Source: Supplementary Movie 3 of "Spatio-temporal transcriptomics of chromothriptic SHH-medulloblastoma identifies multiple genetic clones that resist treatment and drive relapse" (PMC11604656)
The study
The authors compare childhood SHH medulloblastomas with and without chromothripsis (massive chromosome rearrangement), using spatial transcriptomics on patient tumours and on patient-derived xenografts in mice. They also examine whether and how the tumour cells are connected to each other, and this includes live imaging of a cell line.

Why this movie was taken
It is one of three movies of calcium imaging in culture, each made with a different calcium indicator. DAOY cells (p53-deficient human medulloblastoma cells with chromothripsis) were grown for three days on Matrigel as a 2D monolayer and loaded for 30 min with Rhod-2 AM (red, brighter when intracellular calcium rises). No added stimulus or drug is mentioned. Single panel, confocal, 20X objective, 37 °C and 5% CO2. The printed clock runs from 00m00s to 04m56s over 86 frames, so about 3.5 s apart in this file (the paper gives 1.26 or 1.89 s per frame for acquisition). The bar above the clock lengthens with time. Scale bar 100 µm.

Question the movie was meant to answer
Does the calcium signal in these cells change over time or stay steady, and if it changes, in which cells and with what timing?

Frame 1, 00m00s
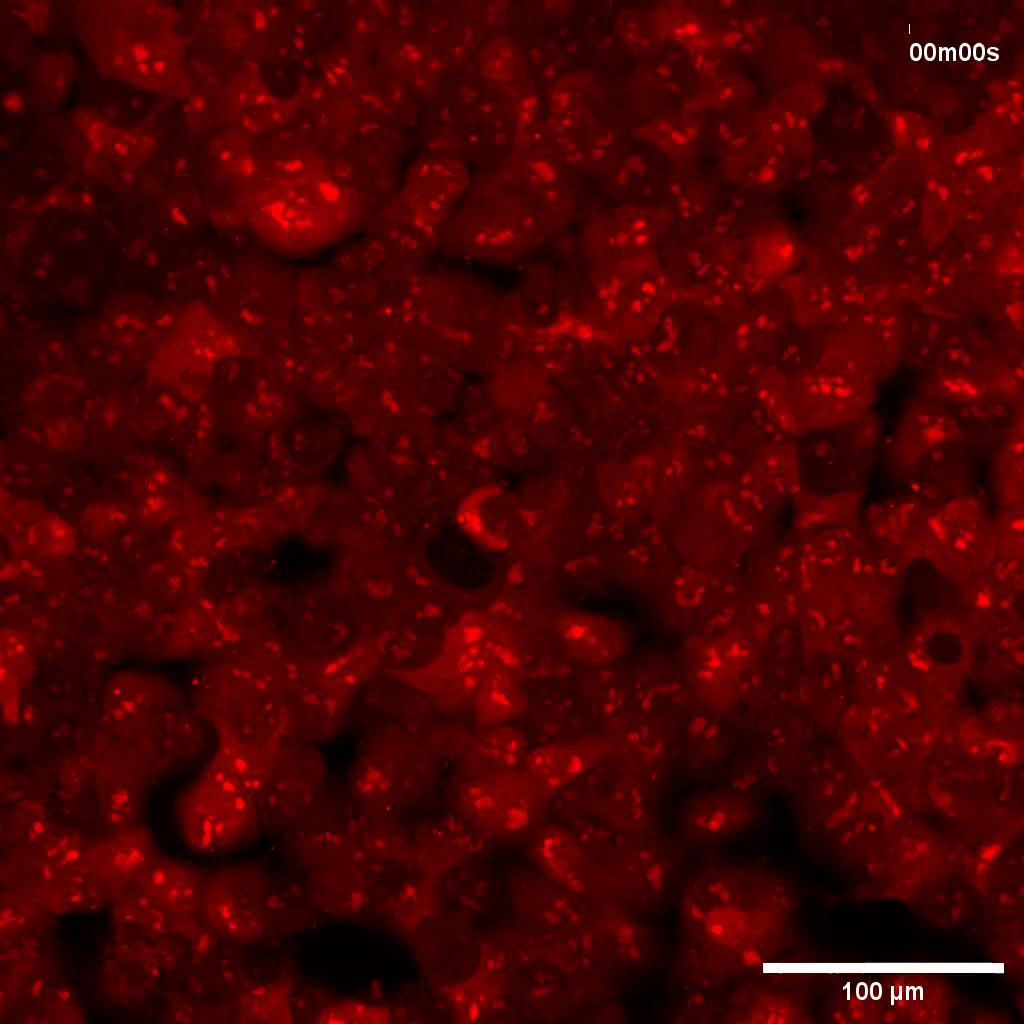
DAOY medulloblastoma cells have grown for three days into a nearly confluent sheet on Matrigel, with neighbours pressed together and only a few cell-free gaps. Cells like these normally hold cytosolic calcium near 100 nM by pumping it out across the plasma membrane and into the endoplasmic reticulum. IP3 receptors can release that store, calcium can enter from outside, and mitochondria take up part of any rise. In other coupled cell sheets, gap junctions pass IP3 or calcium between neighbours, and released ATP can also spread a signal. With no stimulus mentioned, the movie asks whether these cells generate calcium changes on their own, and whether neighbours share their timing.

At this moment most cells show low, diffuse Rhod-2 signal, consistent with resting calcium, while a scattered minority, including a few rounded or domed cells, are brighter. These may have higher calcium, but Rhod-2 is not ratiometric, so heavier dye loading or a thicker cell would look the same. Nearly every cell also contains bright dots and short rods. Rhod-2 AM is positively charged and known to collect in mitochondria, so many are probably mitochondrial, though dye in nucleoli or lysosomes is possible. One frame cannot separate active cells from steadily bright ones; only changes within each cell can.

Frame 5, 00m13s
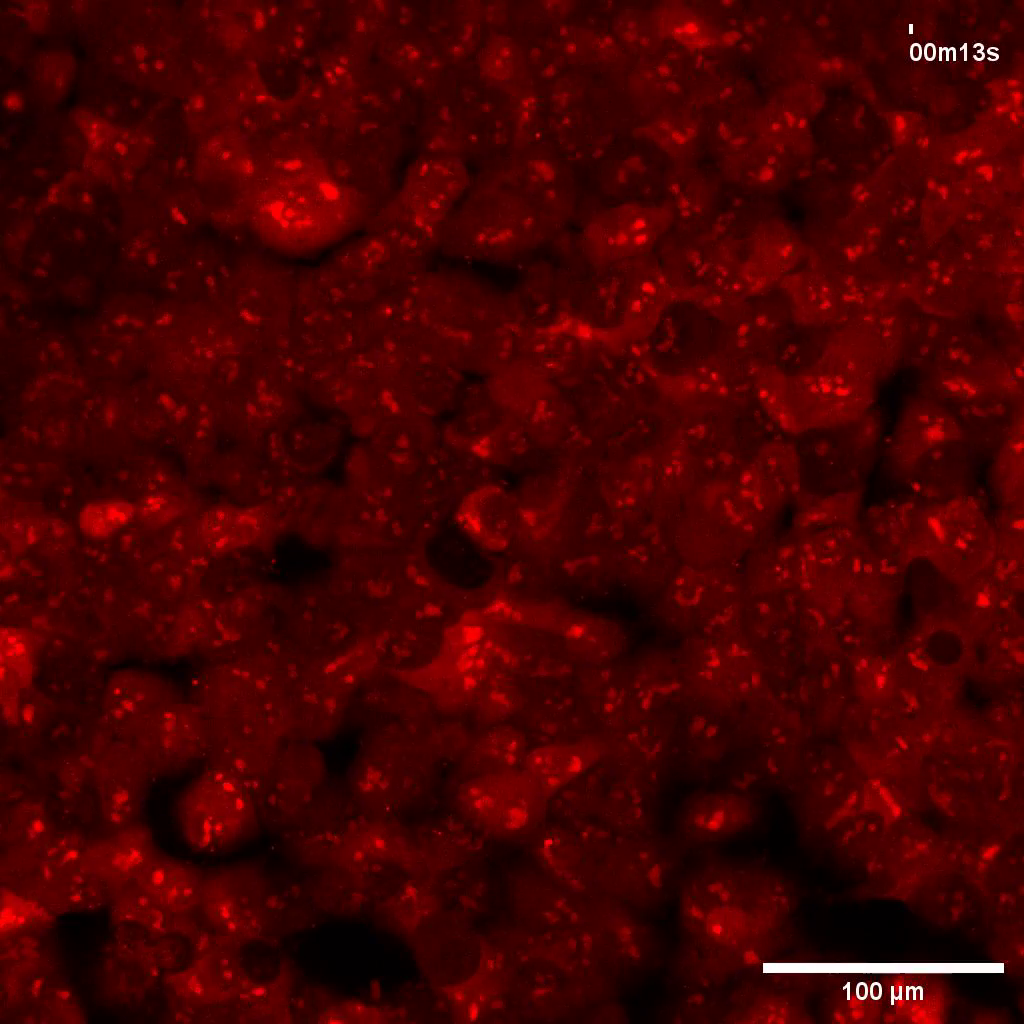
Individual DAOY cells are raising and lowering their calcium within seconds with no stimulus mentioned, while most of the sheet stays steady. Between 1 and 7 s, three cells toward one edge brighten, well apart with quieter cells between them; one rounded cell stays high at 13 s, while the corner cell has begun to dim. Meanwhile, a polygonal cell that was bright at the start drops to its neighbours' level within the first few seconds, so it was probably caught near the end of a transient.

Because Rhod-2 rises and falls through the cell body while neighbours hold steady and stay in place, focus drift or bleaching is unlikely. Brief IP3-driven release from the endoplasmic reticulum, then pumping by SERCA and the plasma membrane, would fit, though calcium entry is equally possible. The large domed cell barely changes, favouring heavy dye loading or thickness over a transient. No front crosses adjoining cells, so shared timing is not yet evident.

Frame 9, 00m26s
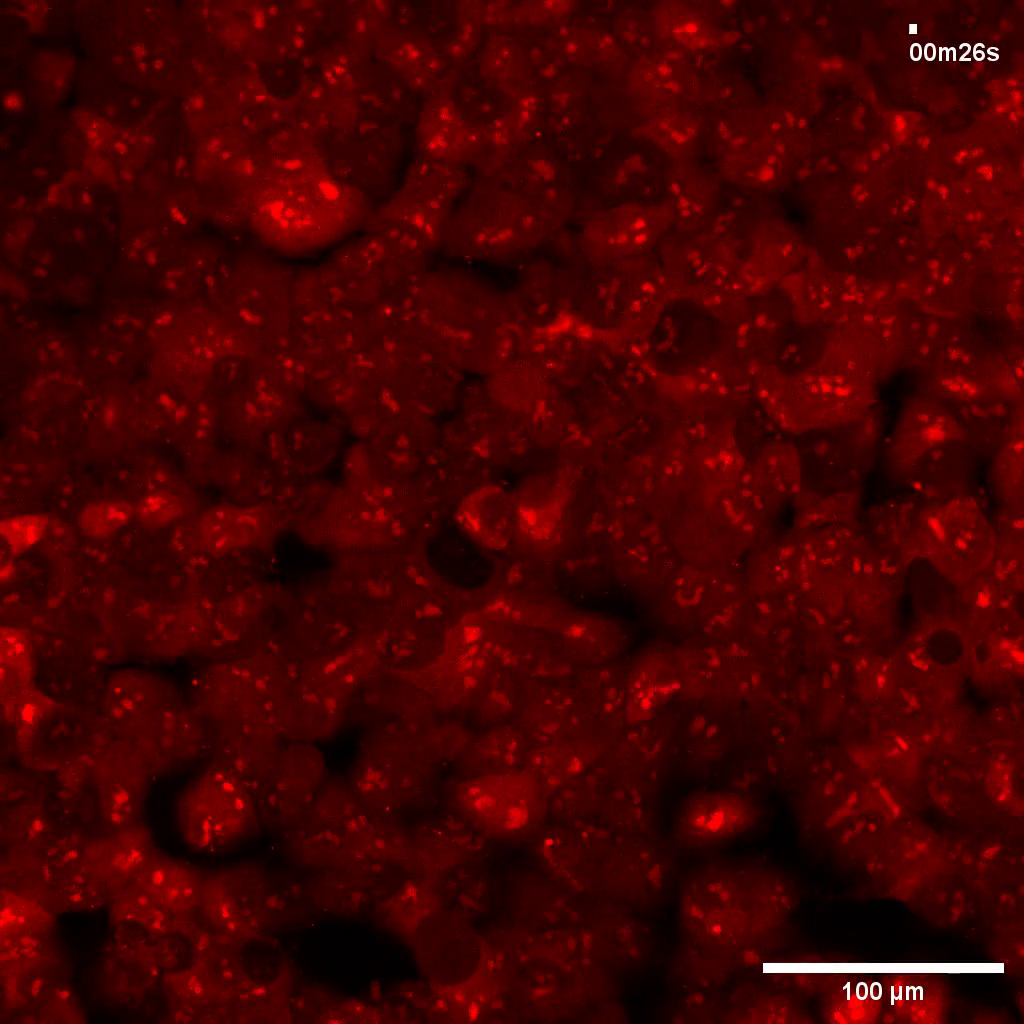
The DAOY cells keep generating calcium transients one by one, each on its own schedule. The cell beside the crescent-shaped cell has raised its Rhod-2 signal by 18-20 s and stays high at 26 s, while the crescent cell itself fades slightly. A cell bordering a gap brightens over the same seconds, and another, farther from both, follows from about 20 s. Meanwhile, a large angular cell and a small tapered one decline, although the tapered cell's domed neighbour stays bright. The rounded cell still high at 13 s is also falling, so its brightness was at least partly a transient.

Opposite changes in adjoining cells argue against tightly shared timing, but not against weak coupling or delayed ATP signalling. Rises take several seconds and some falls last longer, which would fit slow store release followed by pumping. Dots and rods brighten with the cytoplasm in the later-rising cell, perhaps from mitochondrial calcium uptake, though overlapping cytosolic signal could do the same.

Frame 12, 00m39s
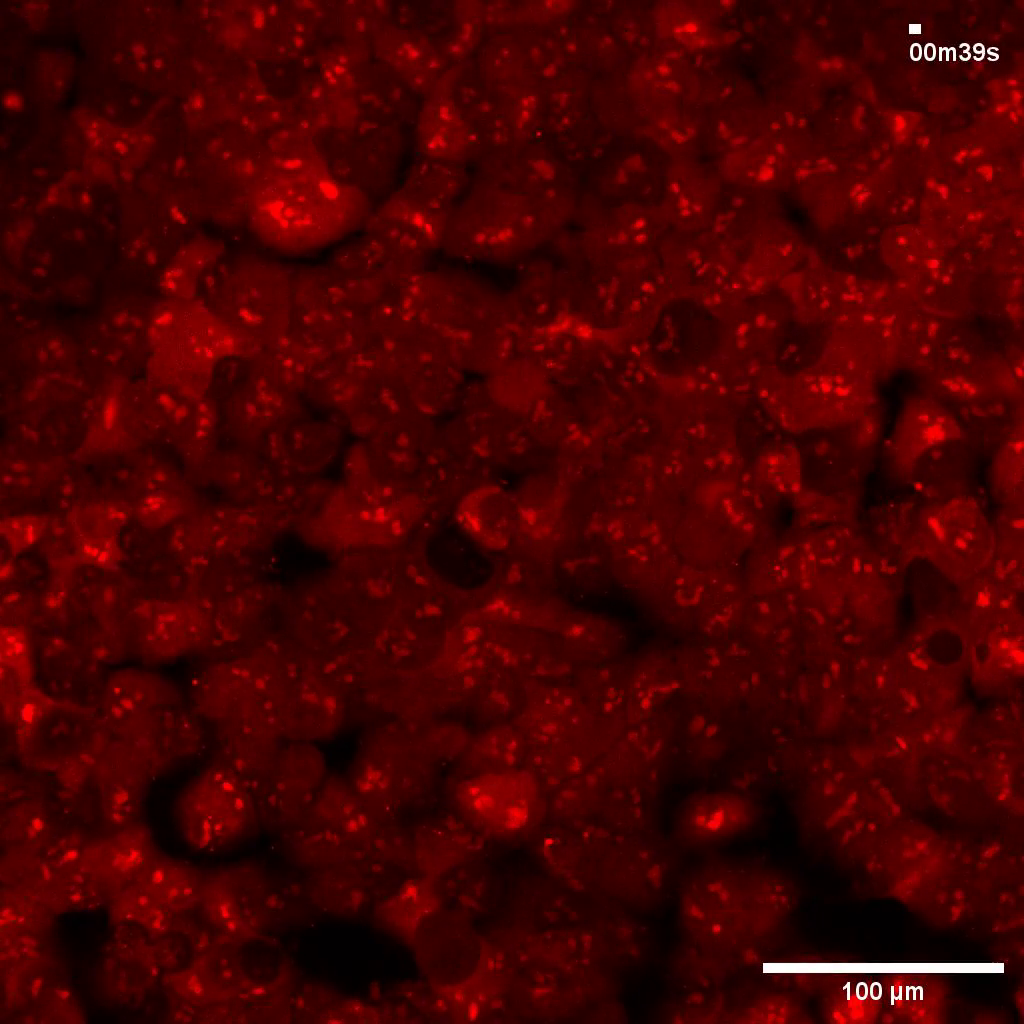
One DAOY cell now completes nearly a whole calcium transient, and it is the polygonal cell that was fading as recording began, so it has fired again. This angular cell, barely above its neighbours at 26 s, has risen sharply by 30 s, is brightest at 34 s and has lost more than half of that gain by 39 s. Rhod-2 fills its body broadly, and its dots reappear as it falls without obvious lasting brightening, so the change is mainly cytosolic, probably nuclear too. Rapid store release or entry followed by pumping would fit. Another cell, beside a small gap, rises by 30 s but stays high at 39 s, so calcium clearance or continued supply differs between cells. The cell beside the crescent cell falls.

A compact cell just above the angular one has been edging up since about 34 s and is clearly brighter at 39 s, and a triangular cell below and to its side climbs over the same seconds. This is a first hint of delayed spread through gap junctions or ATP, but distant cells also brighten, so coincidence remains possible.

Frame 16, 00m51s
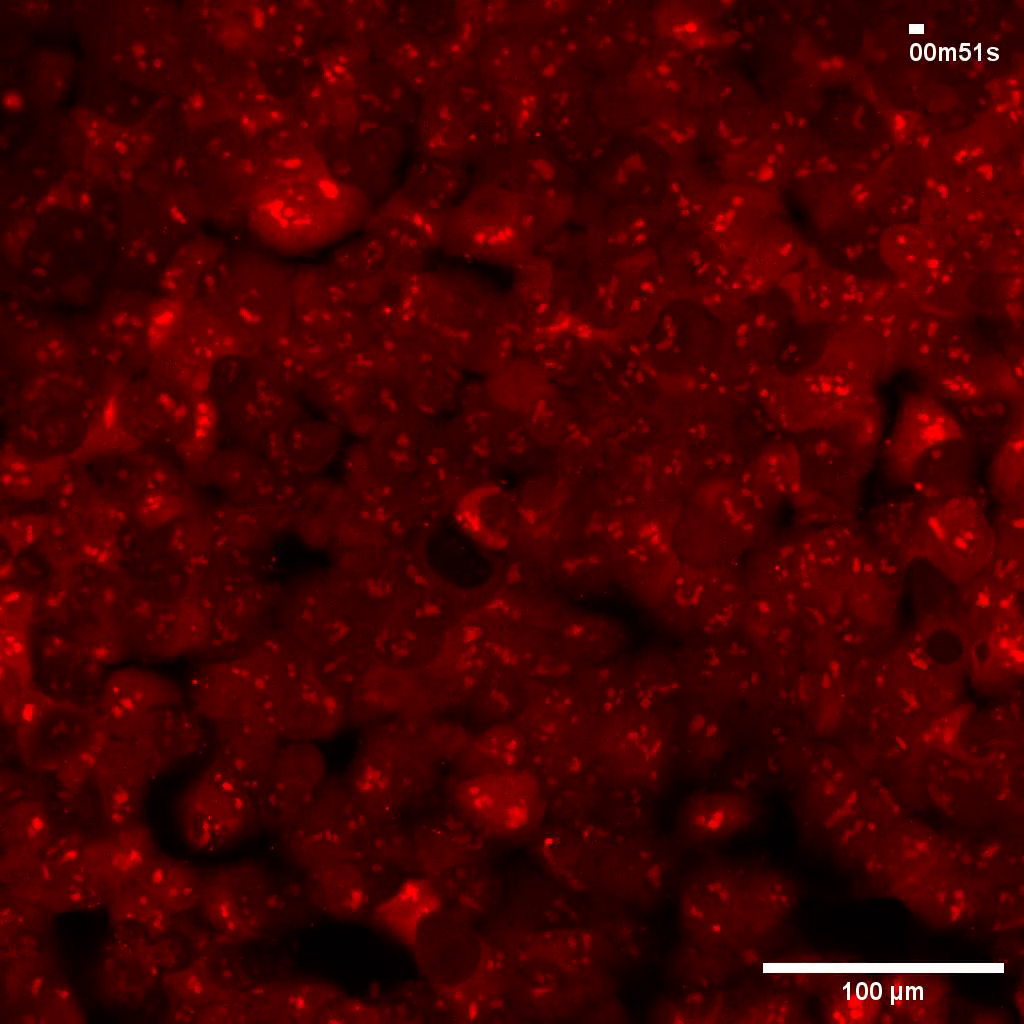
The DAOY sheet keeps handing activity from one scattered set of cells to another, with no common beat. The angular cell returns close to its neighbours' Rhod-2 level by about 43 s, so its transient lasted roughly 15 s. The cell beside a small gap declines more slowly: it is still about half raised at 43 s and back to its starting level only by 51-54 s, so clearance takes longer there. Meanwhile, a cell bordering the large gap climbs over several seconds and is strongly bright by 47-51 s, and a cell far across the sheet brightens from about 43 s.

Beside the spent angular cell, the compact cell just above keeps climbing, and dots in a cell below brighten by 47-51 s. Delayed passage of IP3, calcium or ATP could explain this local sequence, but distant cells start over the same seconds without a visible connecting front, so independent firing fits equally well. The dots may be mitochondria taking up calcium, though cytosolic signal could contribute.

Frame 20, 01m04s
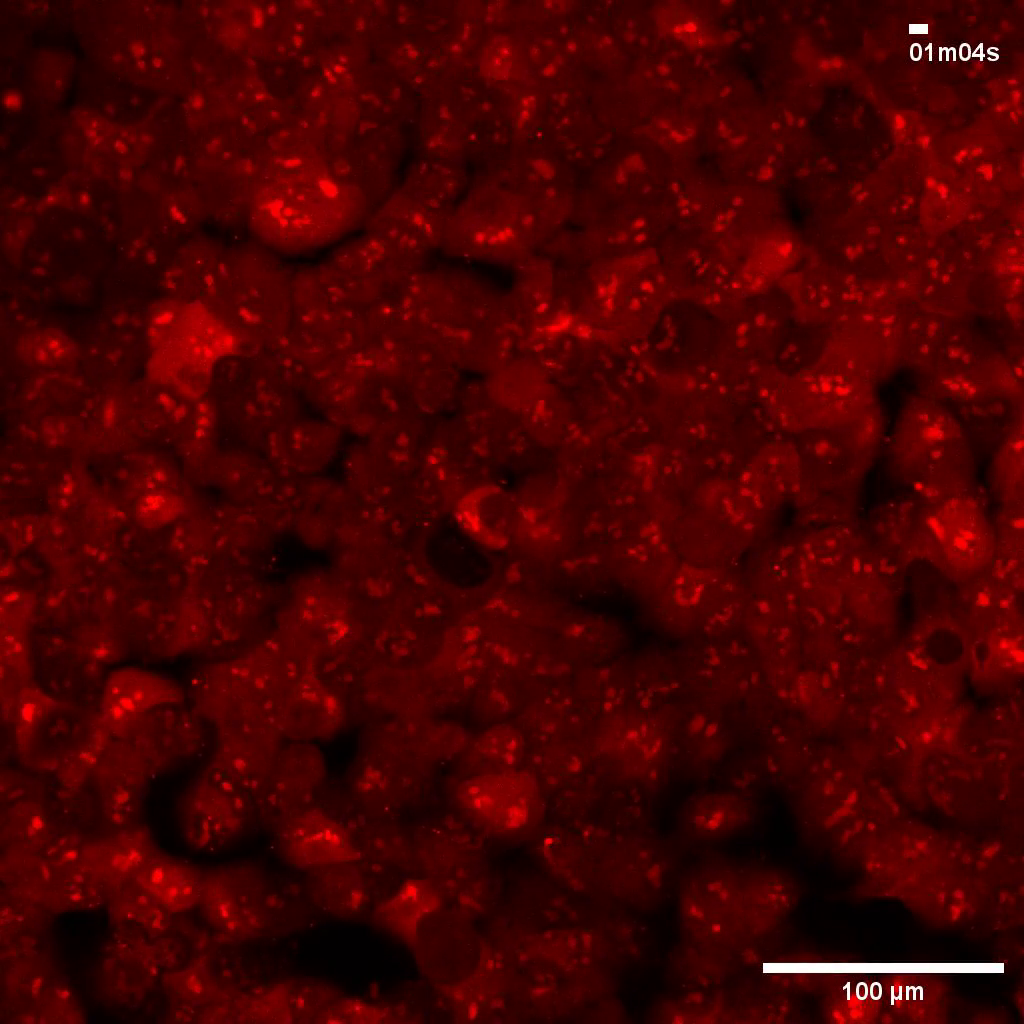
The angular DAOY cell fires again, about 26 s after its last peak: its Rhod-2 signal is rising by 54 s, highest at 60-62 s and down by about a third of its gain at 64 s. The signal spreads evenly through most of the body and masks many dots, so free cytosolic calcium has probably risen, by store release or entry. Together with the fading signal at the start, this makes it a repeat firer, which would fit a store refilled by SERCA and released again, or renewed calcium entry. The rise stops sharply at the border with a dark neighbour, so any gap junctions there do not carry enough calcium to raise that cell visibly within seconds. The compact cell pressed against its upper side is bright too, which makes the pair look like one lobed body, but that cell was high earlier and is already fading.

Elsewhere, the cell bordering the large gap has dropped by 60 s while the cell just below it brightens. Such handoffs would fit delayed IP3 or ATP signalling. However, several separated cells also brighten by 60-64 s, including three across the lower part of the sheet, with no connecting front, so independent firing remains just as plausible.

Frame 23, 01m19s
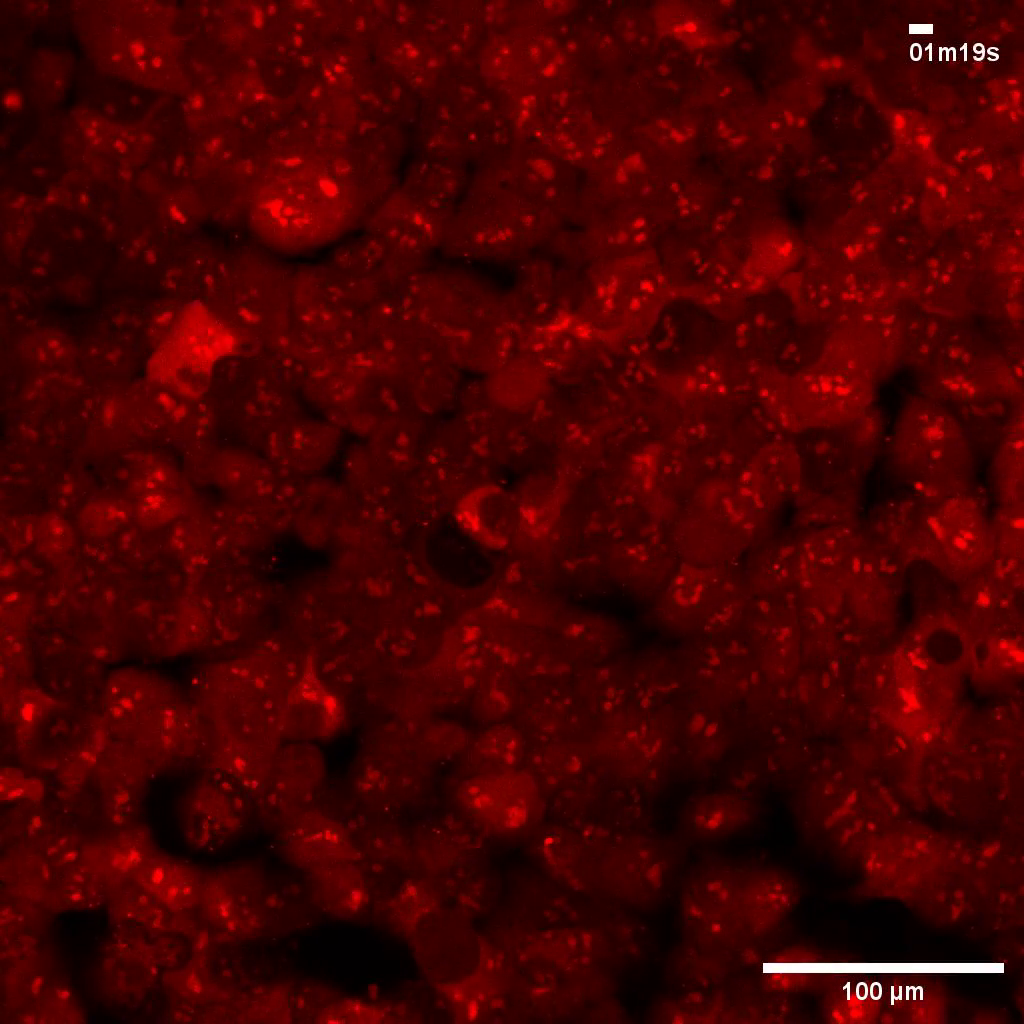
The angular DAOY cell is firing in a series: its Rhod-2 signal drops well below its 64 s level by 71 s, turns up by 73 s and is strong again at 79 s, about 19 s after the previous peak. Refilling of the endoplasmic reticulum by SERCA, followed by another IP3-receptor release, would fit this recovery, as would renewed calcium entry. The rise fills the same angular body as before, now without the bright flank because the compact neighbour has faded, so the two cells keep separate schedules although they touch. Between peaks the cell stays above the level it held at 7-26 s, so its calcium is not fully cleared before the next release. Its dark neighbour again stays dark, so even repeated transients do not visibly recruit it.

Elsewhere, a cell with a thin tapering process brightens by 71 s, as does one beside a dark round vacuole-like space; both remain high at 79 s. The cell bordering the elongated gap fades over the same seconds. These cells are well separated and no front links them, which still favours local, independent timing, although weak coupling remains possible.

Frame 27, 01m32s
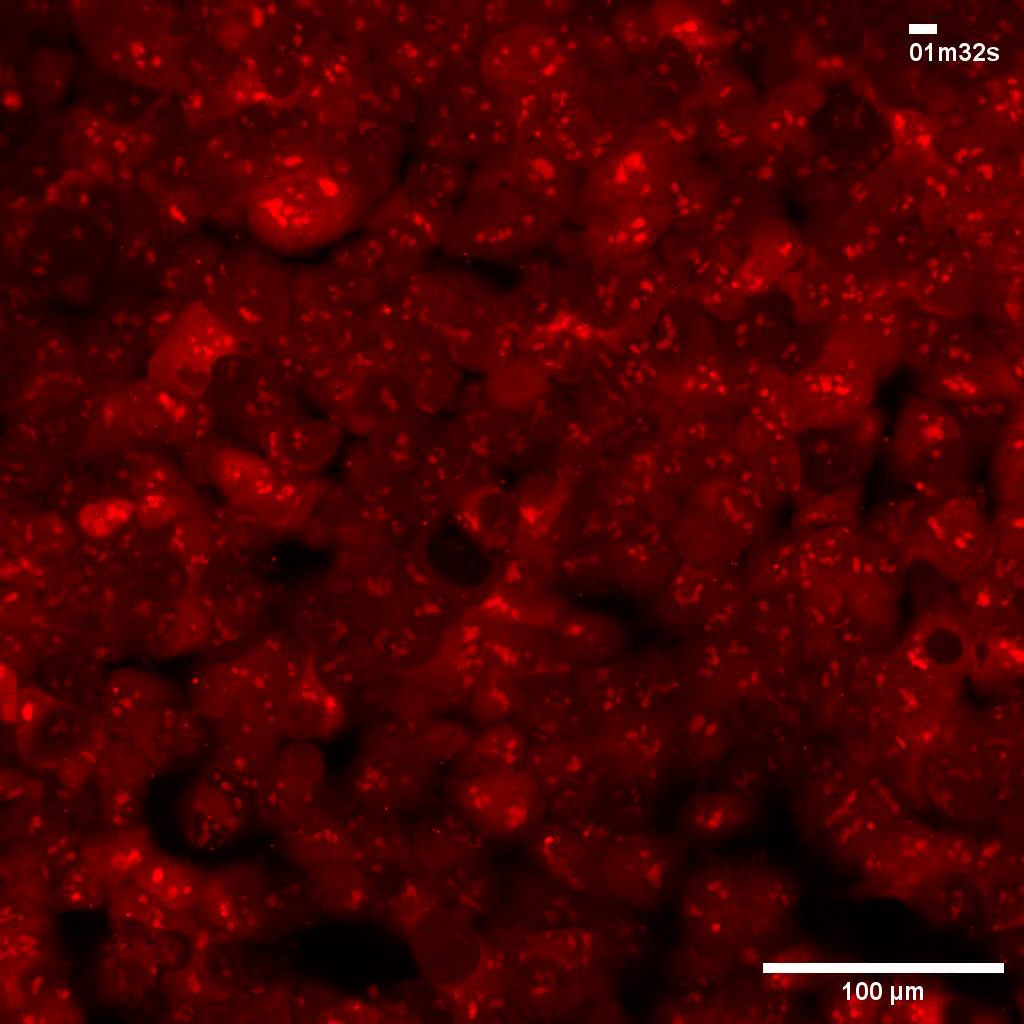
Calcium activity passes to a new scattered set of DAOY cells while some of the previous ones recover. The angular cell declines from its 79 s peak to a trough at 90 s, well above its early resting level, and has already turned up again at 92 s, so a further release or bout of entry begins before the last load is cleared. The crescent cell and the one beside the vacuole-like space stay bright to 83 s, then fade by 90 s.

A compact cell below the angular one edges up by 83 s and is strongly bright at 90-92 s; it is the rounded cell that fired near 13 s, so it too repeats, but at an interval of nearly 80 s against about 20 s in the angular cell. Neighbouring cells therefore run at very different rates. By 90 s an elongated cell about 60 µm away, a cell at the sheet's edge and another far across the sheet have also brightened. The cell between the compact and elongated ones barely changes, so no visible relay links them. The clock jumps from 83 to 90 s, however, so their order and any brief wave would be missed. Independent firing remains the simpler reading, though diffusing ATP could still contribute.

